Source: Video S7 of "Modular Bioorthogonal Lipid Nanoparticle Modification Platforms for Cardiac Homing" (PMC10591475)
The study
The authors coat synthetic lipid nanoparticles (LNPs) with a two-part protein. One part is a surfactant-conjugated supercharged GFP that anchors in the lipid membrane; the other carries mCherry and CshA, a bacterial fibronectin-binding protein. The parts are joined by SpyCatcher/SpyTag chemistry. They test where coated LNPs go in cultured cells and in living fish.

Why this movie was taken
It is one of three views (heart, dorsal aorta, caudal vein plexus) of larval zebrafish, 2 days post-fertilization, injected into the duct of Cuvier with 2 nL (about 3 × 10^6) of LNPs carrying the full coating (1:2-LNPs). This one should be the caudal vein plexus, a venous site. Green is GFP (anchor part), red is mCherry (CshA part). Single merged panel, live confocal; printed clock 0 to 30.30 s; scale bar 10 µm. Fish strain is not stated.

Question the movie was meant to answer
Where are the green and red signals in this venous region, do they coincide, and do they move or stay in place?

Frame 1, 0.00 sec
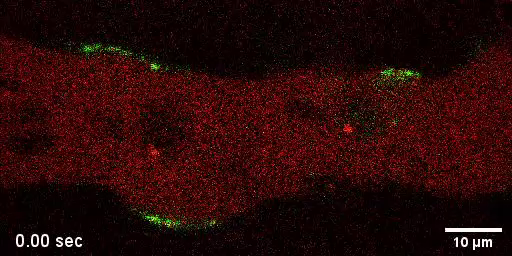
The caudal vein plexus is a network of thin-walled venous channels that carries blood from the larval tail back toward the heart. Its endothelium lines the lumen, where plasma and blood cells flow past. In other zebrafish work, venous endothelial cells here act as scavengers, using receptors such as stabilins to take up circulating nanoparticles, and nearby macrophages help. The experiment asks whether the coated LNPs are held here, and whether the GFP anchor and the mCherry-CshA part stay together in the blood.

At this moment the two parts are largely in different places. mCherry fills a lumen roughly 20–25 µm wide and stops at its walls, so it is mostly dispersed in plasma, either as free protein or on particles too small to resolve. GFP is concentrated in short, discontinuous patches along both walls, including the outpocketing, which fits binding to or uptake by endothelial cells; confocal resolution cannot tell which. The close-up shows mixed signal along the lumenal side of one patch, so some mCherry may be there too, though plasma overlap could explain it. Two compact mCherry spots in the lumen, without matching GFP, may be aggregates or cell-associated material. The dim voids are probably blood cells excluding labelled plasma. One frame cannot show what moves.

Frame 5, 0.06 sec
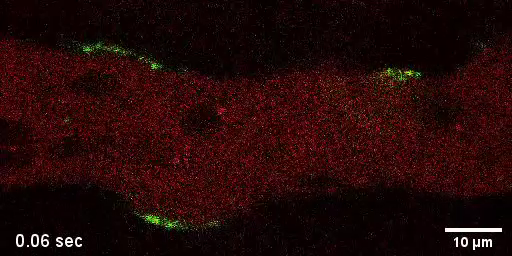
Blood is moving through the channel while the GFP-bearing material stays on the wall. Within 60 ms the cell-sized voids in the mCherry-filled plasma have rearranged: the one in mid-lumen is gone from its earlier position, and others now lie nearby and toward both ends. This supports reading them as circulating blood cells, probably mostly erythrocytes, that exclude the labelled plasma. The two compact mCherry spots have also left their places, so they were not fixed to endothelium. Fainter spots elsewhere cannot be matched to them, so flow direction and speed remain open.

The GFP patches keep their positions on both walls despite this flow, which fits material bound to or inside endothelial cells, though 60 ms says little about lasting retention. The mixed signal earlier seen beneath the patch on the upper wall has faded, while mixed pixels now lie within the patch, so wall-held mCherry remains uncertain against pixel noise. Lumenal mCherry remains dispersed.

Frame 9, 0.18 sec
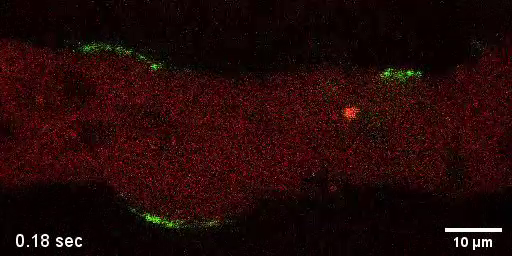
Flowing blood now carries a compact, mCherry-rich body through mid-lumen, while the GFP-bearing material stays on the endothelium. The body is about 3 µm across, far larger than one LNP, so it is probably an LNP or protein aggregate, or a cell loaded with label. It looks slightly orange, but its GFP signal is barely above the spill that image encoding gives any bright spot, so it does not show the two coat parts travelling together. A dimmer mCherry spot lay about 30 µm away, toward the outpocketing, 60 ms earlier. If they are the same body, it travelled at roughly 0.5 mm/s away from the outpocketing, but their different brightness leaves that link uncertain. The cell-sized plasma voids also change places between exposures, too far to be matched confidently.

The wall GFP patches hold position. The mixed pixels noted within the upper-wall patch have largely gone, which argues for noise or passing plasma over stable wall-held mCherry. Faint GFP haze persists in the lumen beneath that patch, probably from wall material out of focus.

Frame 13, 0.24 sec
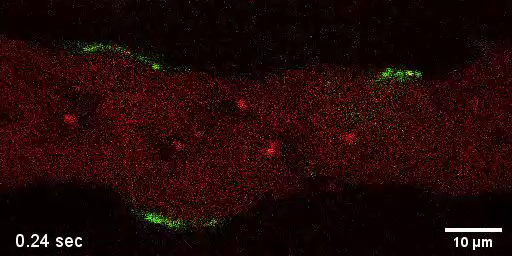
Circulating blood now brings at least four compact mCherry-rich bodies, each about 1.5–2.5 µm across, into the optical section. The brighter body seen 60 ms earlier is no longer in its place; at 0.5 mm/s away from the outpocketing, blood would have carried it about 30 µm, to the edge of the field, so its absence fits that estimate without proving it. Several of the new bodies sit at the edge of or within a plasma void, so some mCherry-CshA is probably stuck to or inside blood cells. Free aggregates passing close to cells by chance could look the same, and only these bodies' repeated pairing with voids would settle it. They show little GFP, so nothing here indicates that the anchor travels with them.

The endothelial GFP patches again hold position while the blood changes around them. A few mixed pixels have returned within both upper-wall patches; their flicker fits noise, encoding spill from bright GFP, or plasma overlap, and is not evidence of wall-held mCherry.

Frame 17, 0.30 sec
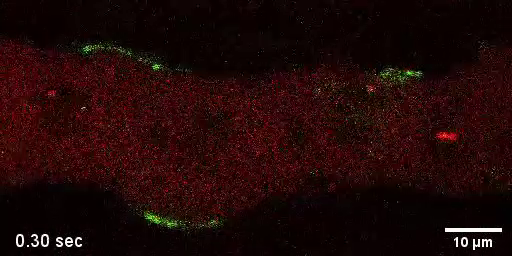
Blood flow has replaced the small mCherry-rich bodies, while the GFP-bearing material stays on the endothelium of both walls. The four bodies seen 60 ms earlier have left their places. A much brighter one, about 4 µm long and 1.5 µm wide, now lies in the lumen beyond the right-hand upper-wall patch, its long axis along the vessel. It shows almost no GFP, so it is probably mCherry-CshA separated from the anchor, or a cell or aggregate carrying it. Its length may be its true shape or partly motion during scanning. Its best partner is the brightest of the earlier bodies, which lay lower in mid-lumen; that match gives about 30 µm in 60 ms, roughly 0.5 mm/s away from the outpocketing, the same as the tentative earlier pair. The nearer, fainter body would give 0.3 mm/s, so the match stays provisional.

One faint body again borders a plasma void, yet other voids have none, so only some blood cells could be carrying mCherry. A small mCherry spot lies just under the right-hand wall patch; only its persistence would distinguish attachment from passage. The mixed pixels in that patch have faded again, favouring noise.

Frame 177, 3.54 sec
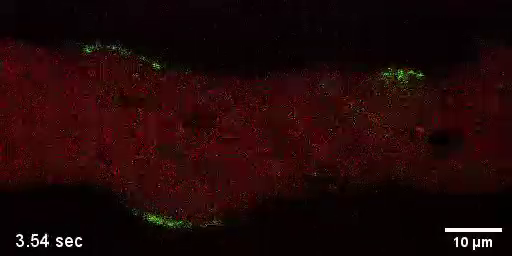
Over about three seconds, the endothelium keeps its GFP-bearing patches on both walls while blood streams past from the outpocketing toward the right-hand patch. The pattern of voids and bodies moves about 27 µm per 60 ms exposure, close to 0.45 mm/s, so this material is anchored. The patches do not hold their brightness: the upper-left and outpocketing GFP is already about a quarter to a third weaker, as the outpocketing's floor edges inward by about half a micrometre. Slight focus change or vessel drift probably explains much of this, with bleaching, encoding or loss of material possible.

The mCherry spot beneath the right-hand patch was gone 60 ms after it appeared, so it was passing.

Circulating material is more varied than the earlier notes suggested. At 0.84 s a body about 3 µm across carries both GFP and mCherry beyond that patch, while another in mid-lumen is mCherry-rich. Small GFP-rich spots pass at 1.92 s, and several mCherry-rich bodies at 3.00 s. In this interval about three quarters of the clear mCherry bodies border a void, against a quarter of random plasma sites, so carriage on or in blood cells is now likely. Plasma mCherry still fills the lumen, so clearance is not evident.

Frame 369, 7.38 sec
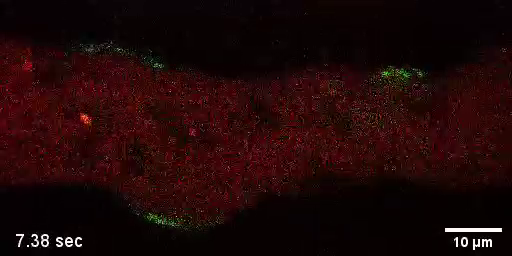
The venous endothelium still holds GFP-bearing material at the same sites through another four seconds of flow, while plasma mCherry fills the lumen with no visible clearance. The left upper patch and the outpocketing patch keep fading: together with the earlier loss, the left one is now under half its starting brightness, and the lower wall beyond the outpocketing has moved inward by nearly another micrometre. The right-hand patch fades less. This steady trend is not noise; gradual drift of the optical section relative to the vessel fits best, but release or bleaching at the fading sites is not excluded.

The blood keeps delivering compact bodies. At 4.32 s one entering the field carries strong GFP and mCherry together, so some aggregates or loaded cells hold both coat parts, though bright autofluorescence remains possible. The orange-looking bodies at 4.14, 6.06 and now carry at most a trace of GFP and are better read as mCherry-rich. Bodies border plasma voids about three times as often as random plasma sites do, which supports carriage on or in blood cells. None visibly lodges on the wall.

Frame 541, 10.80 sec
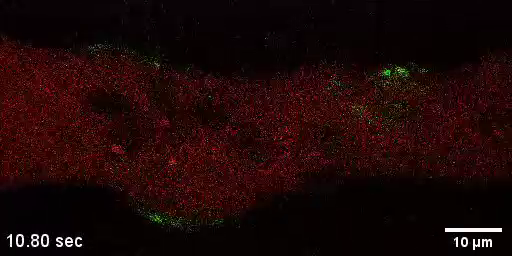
The endothelium keeps its GFP-bearing material at the same wall sites for another 3.4 s while the blood beside it keeps turning over. The left upper patch goes on fading, apart from a small, brief recovery near 7.9 s, and now has about a quarter to a third of its starting brightness; the outpocketing patch fades with it. The right-hand patch instead brightens as it resolves into puncta about 1 µm across, also visible at 9.66. Sites changing in opposite directions fit a drifting optical section better than bleaching or general release. Endosomes or clusters of surface-bound particles could both look like these puncta. The GFP haze beneath them stays put, supporting out-of-focus wall material.

Circulating bodies remain mixed: one carrying both mCherry and clear GFP passes at 7.80 at the edge of a void, a large mCherry-rich one at 7.92, others at 8.52 and 9.66, and GFP-rich spots at 7.92 and 10.20. Some GFP therefore travels in blood without matching mCherry, perhaps on partly uncoated LNPs or their aggregates. About half of the mCherry bodies border plasma voids, some four times the rate at random plasma sites, so blood-cell carriage is likely for many but not all. Plasma mCherry still fills the lumen, and no body visibly lodges.

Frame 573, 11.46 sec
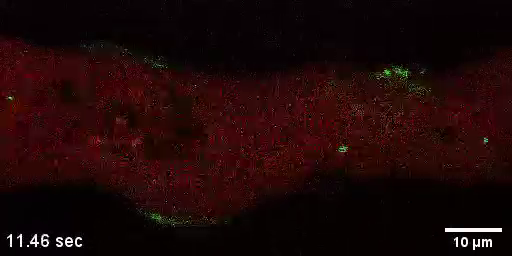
The blood delivers a fresh mixture of bodies while the endothelium keeps its GFP-bearing patches at the same sites. At 11.04 a compact mCherry-rich body, with little or no GFP, lies against the wall at the shoulder of the outpocketing, but it is gone by 11.10. This brief contact was not capture, despite the slower flow likely near the wall.

mCherry-rich bodies border plasma voids at 10.92 and 11.10, and three faint ones now lie among voids. This repeated pairing strengthens the case for carriage on or in blood cells, although the bright, 4 µm-long body at 11.22 has no clear void beside it. Three GFP-rich spots, each about 1–1.5 µm, now sit in the lumen away from obvious voids, so GFP-rich material may travel separately as LNP aggregates.

Lumenal mCherry stays level within its frame-to-frame scatter, so there is no sign of clearance.

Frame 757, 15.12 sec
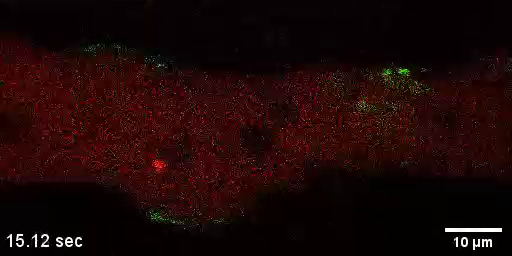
The endothelium, or cells lying against it, keeps its GFP-bearing material through another 3.7 s of flow, but different parts of it are coming into view. The upper-left and outpocketing patches stay faint or fade further, the right-hand patch stays bright as puncta, and two sites near it roughly double: one on its far shoulder and a compact focus about 6 µm inside the apparent lumen edge, within the old haze. Blood would have swept away anything free there, so the deeper focus is probably material on the vessel's curved roof or floor, or in an adherent macrophage. The lower wall beyond the outpocketing keeps moving inward, so entry into focus explains the brightening more simply than new capture. Its mixed signal could be plasma mCherry overlapping it.

The three GFP-rich spots seen at 11.46 are gone by 12.06, confirming that they were circulating. mCherry bodies border plasma voids at 12.66, 13.26 and now, where the body is about 2.5 µm across; about half do so in this interval, against one in eight random plasma sites, so chance pairing is unlikely to explain it. Another mCherry body lies by the left upper patch at 13.26 but is absent at 13.92, so it was not captured. Plasma mCherry is steady.

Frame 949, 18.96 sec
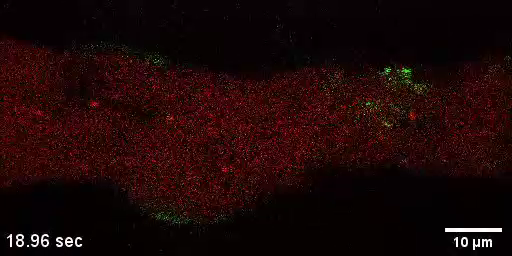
The endothelium, or cells lying against it, keeps its GFP-bearing material through nearly four more seconds of flow, with no mCherry seen to lodge. The right-hand patch keeps its puncta, while the far-shoulder focus and the deeper one each brighten by about 40% and the upper-left and outpocketing patches fade again. Such opposite changes, with the lower wall still moving inward, fit a drifting optical section better than new accumulation. The deeper focus alternates between GFP-rich and mixed signal, as expected if passing plasma overlaps fixed material.

Several bodies pass close to these sites without lodging. Two mCherry bodies flank the deeper focus at 15.78 and are gone by 16.38; a thin, 5 µm mCherry streak at 17.04, probably stretched by motion during scanning, is gone by 17.70. The small mCherry body now beside that focus has not been seen to stay.

Bodies border plasma voids at 15.78, twice at 17.70, and again now. In this interval nearly two thirds of the clear mCherry bodies do so, against about one in seven random plasma sites, so carriage on or in blood cells is likely; the body at 18.30, which shows little GFP, has no clear void. Lumenal mCherry shows no marked loss.

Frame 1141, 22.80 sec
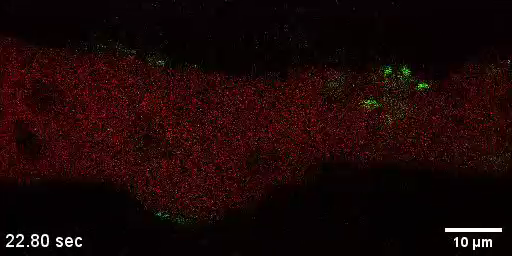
The vessel wall still holds GFP-bearing material, and the right-hand site now reads as four compact foci with haze between them: two at the wall, one on the far shoulder and the deeper one. Their spacing holds to within about half a micrometre for nearly four seconds. The shoulder focus flickers but brightens overall by nearly half, the deeper one less, while the two wall foci dim slightly; that fits a slowly changing plane of focus and is not evidence of new capture. The group spans about 10 µm, so it could be endosomes or surface clusters of one endothelial cell, or vesicles in one adherent macrophage. The deeper focus is now distinctly GFP-rich, favouring plasma overlap for its earlier mixed signal.

The mCherry body beside that focus was gone by 19.62, so it was not captured. mCherry-rich bodies kept passing; at 22.14 three lay in an oblique row about 6 µm long near the lower wall, perhaps one loaded cell or a loose aggregate, its slant possibly due to motion during scanning, and they were gone 60 ms later. A body bordered a void at 21.54, as most clear bodies do in this interval, but the voids now have none, so any blood-cell carriage involves only some cells. Plasma mCherry shows no clear loss.

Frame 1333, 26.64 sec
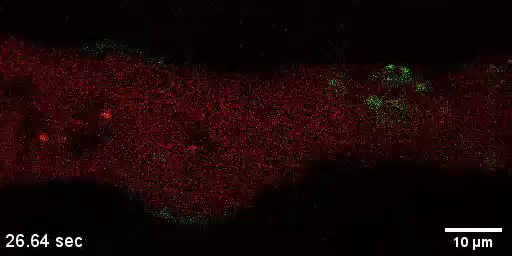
The wall keeps its GFP-bearing material through nearly four more seconds of flow. At the right-hand site, haze now joins the two wall foci into an arc and these foci are dimmer, while the shoulder and deeper foci look broader. Both of the latter were sharp at 25.98, so a small focus shift or noise is likelier than redistribution or release in 0.7 s. A fainter GFP site about 10 µm along the same wall, toward the outpocketing, also stays put and is slowly clearer, so retention extends beyond that cluster. The outpocketing patch is now faint.

In the blood, mCherry bodies border plasma voids at 24.06 and 24.72, and one about 2 µm across now touches a void of roughly 5 µm. About two thirds of clear bodies do so in this interval, against one in seven random plasma sites, which favours some label riding on or in blood cells; two large voids at 24.72 have no body beside them, so this cannot apply to every cell. The bodies at 24.06 and now look orange but carry little GFP, so they add nothing to the case for joint cargo. None visibly lodges. Plasma mCherry stays level within its scatter.

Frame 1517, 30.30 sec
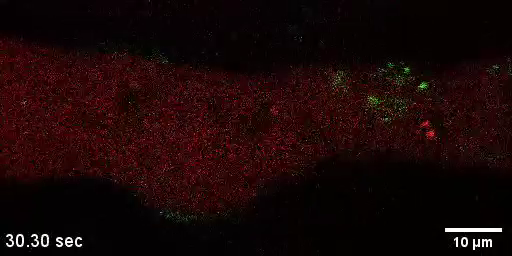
The vessel wall keeps its GFP-bearing material to the end of the 30 s, while blood carries mCherry past it. All four compact foci at the right-hand site are distinct again from 27.84, so their earlier blurring was focus or noise, not release. The shoulder and deeper foci are now about as bright as the fading wall pair, and the upper-left and outpocketing patches are faint. An mCherry body beside the deeper focus at 29.70 was gone 60 ms later. The two-lobed mCherry body now about 7 µm below the shoulder focus was absent 60 ms earlier, so it has not been seen to stay.

mCherry bodies border voids at 27.84 and 28.50, favouring carriage by some blood cells. Small GFP-rich spots (28.50, 29.10) travel away from clear voids, and an mCherry body at 29.10 may carry a little GFP, so the cargo is mixed. Plasma mCherry is only slightly dimmer than at the start.

Overall, the coat signals mostly separate: GFP stationary, mCherry circulating. The GFP part has probably bound to or entered endothelium or macrophages without much CshA part; acid quenching is a poor explanation for the missing mCherry, which tolerates acid better than most GFPs (PMC6032295). Without an uninjected control, fixed autofluorescence or a GFP transgene cannot be excluded.

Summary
Venous endothelium lines a channel through which blood carries the injected material. In other zebrafish work, scavenger endothelium in the caudal vein and nearby macrophages clear circulating nanoparticles (PMC9665412). At 0.00 s, GFP lay in patches along both walls while mCherry filled the plasma. Cell-sized voids, probably erythrocytes, and compact mCherry bodies streamed from the outpocketing toward the right-hand patch at roughly 0.45–0.55 mm/s. Clear GFP-plus-mCherry bodies passed at 0.84, 4.32 and 7.80 s, but none visibly lodged.

Over 30 s the GFP sites stayed near their starting positions, shifting by at most a few micrometres, but changed steadily in brightness. The upper-left and outpocketing patches faded by about 80% or more. The right-hand site went from a wall band to four foci, as shoulder and deeper foci brightened, mostly between 10 and 20 s, and its wall foci dimmed late. Meanwhile the lower wall beyond the outpocketing moved inward by about 4 µm and the outpocketing floor by about 2 µm. Opposite changes under the same illumination cannot be bleaching alone, so drift of the optical section or the vessel probably explains most of them; loss of material could contribute. Plasma mCherry fell by less than 10% in most of the lumen, which does not demonstrate clearance.

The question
Partly answered. GFP is mainly at the vessel wall and stays there; mCherry is mainly in plasma and circulating bodies, and moves. They mostly do not coincide: 0.00 and 0.24 s show the separation, and 10.80, 18.96 and 30.30 s show that the wall sites persist. A few circulating bodies carry both signals; most orange-looking ones carry little GFP. Mixed pixels at the wall need no mCherry, because image encoding gives similar spill around bright GFP. Still, the merged image cannot exclude weak wall mCherry or weak plasma GFP. It also cannot separate binding from uptake, endothelium from macrophages, or LNPs from free protein. In another zebrafish film of the study, a vessel with brighter plasma mCherry shows no wall GFP; this argues against general autofluorescence or mCherry spill if settings matched, but without an uninjected control the source of wall GFP remains unproven.

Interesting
1. The wall holds GFP with little visible mCherry. The coat may have come apart, or LNPs lacking CshA may be captured while free mCherry-CshA circulates. If the supercharged GFP leaves a net positive surface, simple adsorption is possible, because cationic liposomes stick to vessel walls in zebrafish (PMC7371701). GFP quenching cannot explain the pattern, and mCherry usually tolerates acid (PMC6032295), so its absence is notable. Confidence: moderate for separation, low for cause. Test: label the lipid separately, inject each protein alone, and check coat integrity in plasma.

2. The right-hand foci keep nearly fixed spacing, to within about 1 µm, beside flowing blood (18.96–30.30 s). They could be endosomes or surface clusters in endothelium, or vesicles in a macrophage. Confidence: high that they are anchored, low for cell type. Test: z-stacks with endothelial and macrophage reporters, then stabilin mutants.

3. Compact mCherry bodies usually border a plasma void (0.24, 17.70, 28.50 s): about 60% do, against 17% of random plasma sites in the same exposures, and the void is one-sided and cell-sized. CshA may attach label to some blood cells, or cells may have engulfed it. Confidence: moderate for association with cells, low for how. Test: faster imaging with erythrocyte and leukocyte reporters, comparing mCherry without CshA.

